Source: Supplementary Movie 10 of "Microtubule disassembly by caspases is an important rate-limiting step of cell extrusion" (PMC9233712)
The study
The authors film the pupal notum of Drosophila, a single-layer epithelium on the back of the thorax, where many cells in the midline are expelled from the layer (cell extrusion). They ask which cell components change as a cell is extruded.

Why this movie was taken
It is part of the description of microtubules in extruding cells without drug treatment. The text links it to EB1-GFP, a marker of growing microtubule plus ends, expressed with pnr-Gal4; E-cad-tdTomato (knock-in) marks cell-cell junctions and so the cell outlines. Pupae are about 16 h after pupal formation. Three panels show the same field: left, merge (EB1-GFP green, E-cad magenta); middle, E-cad alone; right, EB1-GFP alone. The panel identities are inferred from the text and colours, as the full caption was not available. Movies are generally local projections around the apical plane. 61 frames; the interval is not certain, and the printed clock reads 00:00 in both the first and last frames, so it cannot be used. Scale bar 5 µm.

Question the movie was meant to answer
Does the EB1-GFP signal in an extruding cell and its neighbours change during extrusion, and if so when and where?

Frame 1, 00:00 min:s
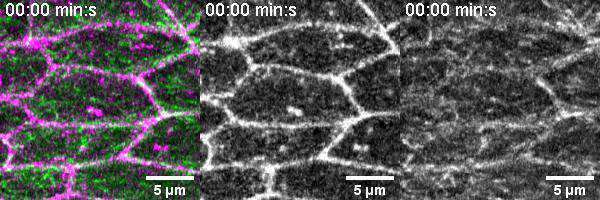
The pupal notum is a single-layered epithelium whose cells are held together by a belt of E-cadherin adherens junctions, tied inside each cell to contractile actomyosin. To expel a cell, the tissue has to shrink that cell's apical surface while its neighbours keep contact and close over the gap. In other work on this tissue, effector caspase activation precedes extrusion and is required for it (PMC13687027). Beneath the apical surface lies a microtubule meshwork; EB1 binds growing plus ends more tightly than the older lattice (PMC10883673), so EB1-GFP mainly reports where microtubules are polymerising rather than the whole polymer. The experiment asks whether that growth changes in the extruding cell or around it as its apex closes.

For now the layer is intact. E-cad outlines are continuous, and the cells are broad and stretched along a common axis; the central cell, probably the one to watch, still spans well over 10 µm, with no sign of constriction. EB1 forms fine speckles and short streaks through the apical cytoplasm of all cells, suggesting widespread growth with no cell clearly favoured. It is also high along some contacts, notably one end of the central cell, which may mean microtubules running beside the junction, although E-cad bleed-through could contribute. E-cad clusters inside several cells are probably endocytic vesicles.

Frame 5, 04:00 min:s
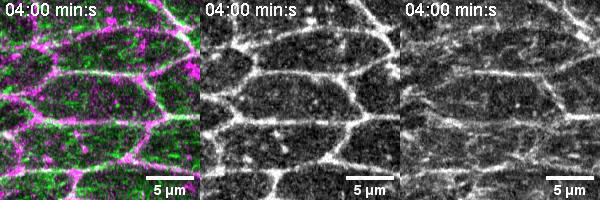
The central cell fluctuates slightly in shape but gives no sign of sustained constriction. Its upper contact flattens and its width dips from nearly 6 to about 5 µm by 03:00, costing roughly 8% of its apical area, while its long axis holds. A change this small, with no further loss by 04:00, is within what ordinary junction fluctuation could produce. E-cadherin stays continuous around it, so adhesion is intact.

Microtubule growth continues in all the cells. The EB1 streaks form a new pattern each minute, as expected if plus ends grow for only seconds, so individual comets cannot be followed at one frame per minute. EB1 is somewhat lower inside the central cell than in the cell below at 04:00, but it was so from the start, so this is a standing difference between cells and not a loss. EB1 along its contacts also fluctuates, now strong on the upper one, perhaps from changing microtubule alignment or focus.

The E-cad cluster in the central cell nears the lower junction by 02:00, abuts it by 03:00, and is no longer distinct at 04:00. If it is the same vesicle, it may have returned E-cad to the junction, or simply left the projected plane.

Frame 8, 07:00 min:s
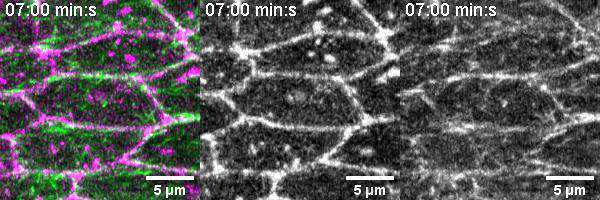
The central cell is still not constricting. Its vertices stay close to where they were and its length holds. Its lower contact, nearly straight at 04:00, bows outward into the cell below from 05:00 on and stays bowed. A shrinking apex with rising junctional tension would tend to straighten or draw in that edge, so this probably reflects a small shift in the balance of tension or pressure between the two cells. E-cadherin still encloses the cell.

Microtubule growth has not clearly changed in this cell. Its interior EB1 is streaky at 05:00, sparser at 06:00 and low again at 07:00, but parts of neighbouring cells also dim in some frames, so a specific loss is still unproven. EB1 persists along its upper contact, brightest in one stretch at 06:00.

A diffuse E-cad patch over 1 µm wide appears mid-apex at 07:00, perhaps an endosome or a medial cluster. Similar spots come and go, which weakens the idea that the earlier vesicle rejoined the junction.

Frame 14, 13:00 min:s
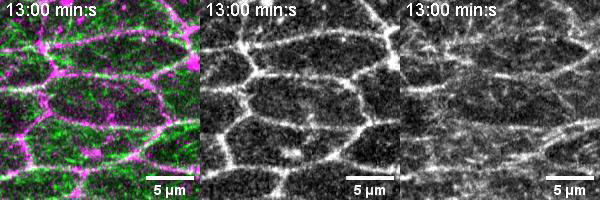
The central cell may be starting to change shape, though not yet extruding. Its tapered left end becomes blunter and draws in by roughly 1 µm, while its width barely changes. Part of the apparent movement is tissue drift, since neighbouring vertices shift too, so the net shortening is small. Its right contact, smooth at 08:00 and 09:00, becomes wavy by 12:00 and 13:00. A contact pulled taut would be straighter, so this probably reflects local slack or uneven pulling rather than a contracting ring. E-cadherin remains continuous, and the earlier diffuse patch has not persisted as a stable structure.

EB1 brightens along that right contact at 08:00 and 09:00, then fades, again a transient enrichment. Inside the cell, growing ends still appear as oblique streaks at 11:00 and 12:00. At 13:00 the interior is dimmer than the cell below, but its own EB1 level is the same as in the first minutes. Microtubule growth has therefore not declined in this cell so far; the contrast comes from a neighbour that carries more EB1.

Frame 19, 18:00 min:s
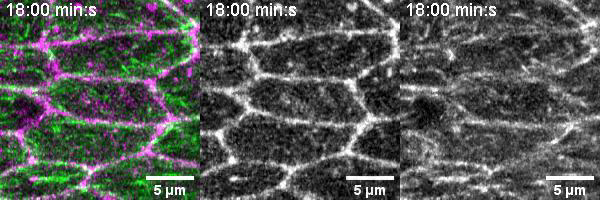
The central cell probably makes a small apical narrowing here. Its width falls from about 5 to about 4.5 µm, while its length barely changes, so it loses roughly a tenth of its area. The lower contact loses much of its outward bow, and the wavy right contact becomes straighter from 16:00 on. Both fit rising junctional tension or falling outward pressure, reversing the slack I inferred at 13:00, though actomyosin is not labelled and a change this small could still be a fluctuation. E-cadherin remains continuous, so the neighbours follow the shrinking edge without losing adhesion.

Microtubule growth inside the central cell does not change with this narrowing. Its EB1 level stays where it was at the start, with short streaks still appearing, and it remains about four fifths of the average in the cells above and below. The right neighbour brightens for a few minutes around 15:00 to 18:00. The left neighbour contains a darker EB1-poor zone, most distinct at 18:00. This may be an excluded organelle, a difference in apical depth or local microtubule loss; whichever it is, the apex can narrow slightly, and a neighbour can go dim, without any drop in the central cell.

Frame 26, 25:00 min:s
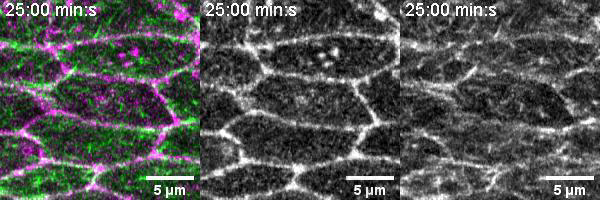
The narrowing of the central cell reverses. Its width rebounds within a minute, from about 4.5 µm at 18:00 to about 5 µm at 19:00, and stays there through 25:00 with its length unchanged. My 18:00 reading of a slow constriction now looks like a fluctuation, with the apex settling about a tenth smaller than at the start. Its right contact bows outward around 22:00 and 23:00, then runs straight and oblique by 24:00 and 25:00, which could mean rising tension there but without any loss of apical area. E-cadherin still encloses the cell.

Microtubules are still growing in this cell. Short and curved EB1 streaks are plain in it from 23:00 to 25:00, about as frequent as in the cell above. Its overall EB1 level has slipped by about a tenth at 24:00 and 25:00, but the cell above dips too, so a loss confined to the central cell is not yet shown. The left neighbour is as dim or dimmer over much of this interval, its dark zone becoming less distinct after about 23:00, and it is not constricting.

Bright E-cad puncta, probably endosomes, gather in the cell above at 25:00.

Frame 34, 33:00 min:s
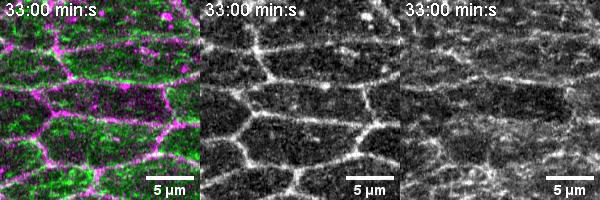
The central cell now narrows steadily and loses growing microtubule ends over the same minutes, making it the likely extruding cell. After holding its area near 59 µm² until about 26:00, it loses about a fifth of it by 33:00, as its width falls from about 5 to 4 µm and its right contact shortens and turns upright; its length is kept. E-cadherin stays continuous, so the cells above and below follow the edge in without detaching.

EB1 inside it holds at about four fifths of the level in those two cells until about 27:00, with a few short streaks up to 30:00, then drops to about three fifths by 32:00. The right half empties first, from 31:00; a few streaks remain at its left. Its diffuse E-cad persists, arguing against simple defocus. The loss and the sustained narrowing begin within a few minutes of each other, so their order cannot be read here. In other work, caspase-driven microtubule disassembly makes cells more deformable and helps start extrusion (PMC13687027); this timing fits that but shows only association.

The right neighbour changes the opposite way: from 30:00 to 33:00 its EB1 rises beside the shared contact. The left neighbour's dark zone recurs until 30:00, so low EB1 alone does not mark an extruding cell.

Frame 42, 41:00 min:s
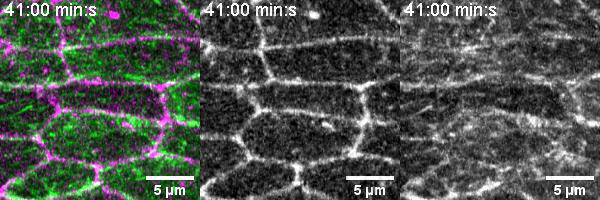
The central cell continues to close its apex, losing nearly another fifth of its area by 41:00. Most of this comes from its width, which falls from about 4 to a little over 3 µm. Its length holds until about 39:00 and then drops by 1 to 1.5 µm: the lower corner of the right contact moves inward by nearly 1 µm, and the left end is blunted. The constriction is therefore slow and uneven, starting across the short axis. E-cadherin remains continuous, so the neighbours stay attached as they take up the space.

Microtubule growth reaches its lowest level inside this cell, about half that of the cells above and below at 37:00. The right half is nearly empty from 35:00 to 39:00. Some signal and a few faint streaks return at 40:00 and 41:00, so growth is reduced, not abolished. The left neighbour has regained EB1 since about 34:00, so its earlier dip was reversible.

The right neighbour now carries the strongest change outside the cell: its EB1 roughly doubles from its level at 25:00 to 29:00 across the part in view. Its tip has not yet narrowed, so crowding there cannot explain the start of the rise; more microtubule growth or a change in apical depth could. From 38:00 the cell below also carries more EB1 beside its shared contact, a smaller rise.

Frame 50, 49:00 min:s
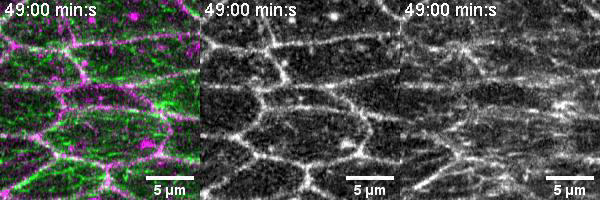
The central cell now constricts clearly, and fastest at its right end. From about 42:00 its upper right corner is drawn inward, by roughly 3 µm in all and with the largest step between 48:00 and 49:00, against a slight tissue drift the other way. Its upright right contact becomes oblique, and the right neighbour wedges into the space. Its width falls from about 3 to nearer 2.5 µm, and the apex loses about half of its area, from nearly 40 to 20 µm². Closure speeds up within this interval: area holds near 34 µm² from 43:00 to 45:00, then falls by 3 to 4 µm² a minute. E-cadherin remains continuous, consistent with neighbours being pulled in, or moving in, without detaching.

Growing microtubule ends stay scarce inside it, at about two thirds of the level in the cells above and below, while the cell below fills with long EB1 streaks, especially at 46:00. The right neighbour keeps its high EB1, now concentrated beside the retreating contact from 44:00 and strongly at 48:00 and 49:00. Its microtubules may be reorganising toward the closing cell; crowding in its narrowing tip could now add to a signal that was already high.

E-cad puncta, probably endosomes, gather near the lower cell's right contact, forming a bright patch by 49:00.

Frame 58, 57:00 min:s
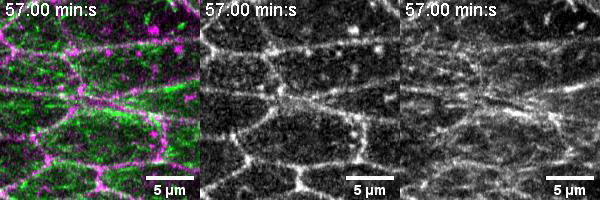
The central cell now collapses most of its remaining apex, confirming that it is extruding. Its area goes from about 20 to a few µm² in eight minutes, carrying on the fast closure that began around 45:00. By 52:00 the cell is a short oblique remnant, by 54:00 a small triangle, and by 57:00 a sliver about 1 µm wide. The right neighbour's wedge advances toward the left neighbours as the cells above and below converge, so they take over the surface as it is vacated.

E-cadherin no longer forms a crisp outline: from 50:00 the cell's edges blur, and diffuse E-cad inside the remnant brightens by about half by 54:00. Crowded, folding membrane, junction remodelling or sinking of the apex could each cause this, and no gap opens between cells.

The remnant stays poorer in EB1 than the cells closing around it, so the depletion established before collapse persists, though from about 55:00 it is too small to separate from the signal at its edges. It is not the only dim place: the lower left neighbour has equally dark or darker zones at 53:00, 56:00 and 57:00. The right and lower neighbours show EB1 bands beside the closing contacts, strongest below at 54:00 and 57:00. Their microtubules are probably realigning along the closing edge, though compression of cytoplasm there could contribute.

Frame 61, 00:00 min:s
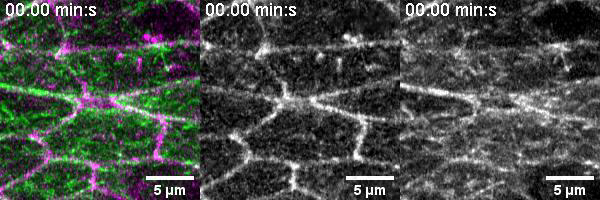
The extruding cell is closing its last apical remnant but has not vanished by the end, one hour in (the clock simply rolls over after 59:00). Between 57:00 and 58:00 the oblique sliver becomes a short patch, then shrinks gradually from nearly 4 to about 3 µm long, while still about 1 µm wide. The right neighbour's tip keeps advancing. E-cadherin edges meet around a diffuse E-cad patch with no gap, so the layer stays sealed, but neighbours have not yet joined across it.

EB1 stays low in the remnant, though at the end the dark spot is small and nearby signal may blur into it. EB1 bands flank both long sides at 58:00, then shift to the right neighbour's tip. A strong band along a left neighbour's contact shows such enrichment is not exclusive to closing edges.

Overall, growing microtubule ends fell at about the same time as sustained narrowing began, some twenty minutes before the fast collapse. EB1 in the right neighbour also rose well before that collapse, while the bands flanking all the closing contacts came during it. Whether the loss permits constriction needs perturbation.

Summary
The notum epithelium expels a cell by shrinking its apex while E-cadherin contacts hold it to neighbours that take over the surface. One central cell does this over about an hour by the printed clock, which rolls over to 00:00 at the end. Until about 25:00 its apex only fluctuates, ending roughly a tenth smaller, with a dip at 18:00 that reverses by 19:00; EB1 streaks show microtubules growing in all cells. From about 25:00 to 27:00 the apex begins to narrow steadily and growing plus ends become fewer inside it, reaching about half the level of the cells above and below at 37:00. The right neighbour's EB1 rises from 30:00 to 33:00. Area falls from about 59 µm² at 25:00 to 39 at 41:00, mostly across the short axis. Closure accelerates from 45:00, as the right end is drawn in and the right neighbour wedges forward, and leaves a sliver by 57:00. A remnant about 3 µm long persists at the end, with no visible gap in the layer, so complete extrusion is not shown. Actomyosin and caspase activity, known to act in this tissue, are not labelled here.

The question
Yes for this cell. Inside it, EB1-GFP holds at about four fifths of the level in the cells above and below until about 27:00, falls to three fifths by 32:00 and half at 37:00, then stays at roughly two thirds. The right half empties first. A few streaks at 40:00–41:00 show that growth is reduced rather than abolished. The fall and the sustained narrowing start within a few minutes of each other, so the movie shows them as concomitant and cannot say which began first; both precede the fast collapse by about twenty minutes. In neighbours, EB1 about doubles in the visible part of the right one between 29:00 and 37:00, and rises less beside the lower contact from 38:00; bands flank the closing edges at 54:00–58:00. This is less certain, since contact EB1 fluctuates throughout, the right neighbour also brightened briefly at 15:00–18:00, and depth or crowding may contribute. It is one cell, and EB1 reports mainly growing ends, not total microtubules or cause. Other work reports that caspase-driven microtubule disassembly promotes the start of extrusion here (PMC13687027).

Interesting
First, closure is slow, then fast: a little over 1 µm² a minute from 25:00 to 41:00, then 3 to 4 between 45:00 and 50:00. EB1 is already at its lowest before the acceleration, so a further microtubule loss is not what triggers it. A late rise in contractility could be, but that is a guess. Imaging myosin II with laser cuts of junctions before and after the transition would test it.

Second, closure is lopsided, and the right side changes first. The extruding cell's right half loses EB1 at 31:00 while the right neighbour gains it, about ten minutes before that end retreats. The neighbour may actively move in, or may be pulled. I am confident of the asymmetry, not of its cause. Severing microtubules in that neighbour alone would help separate these.

Third, the lower left neighbour has an EB1-poor zone, distinct at 18:00 and recurring until 30:00, recovered by about 34:00, and dark again in places after 50:00, without being expelled. Microtubule growth might dip reversibly without extrusion, or an organelle or depth change could exclude the signal. Confidence is low. Imaging a microtubule marker in full z-stacks with a caspase reporter would distinguish these.

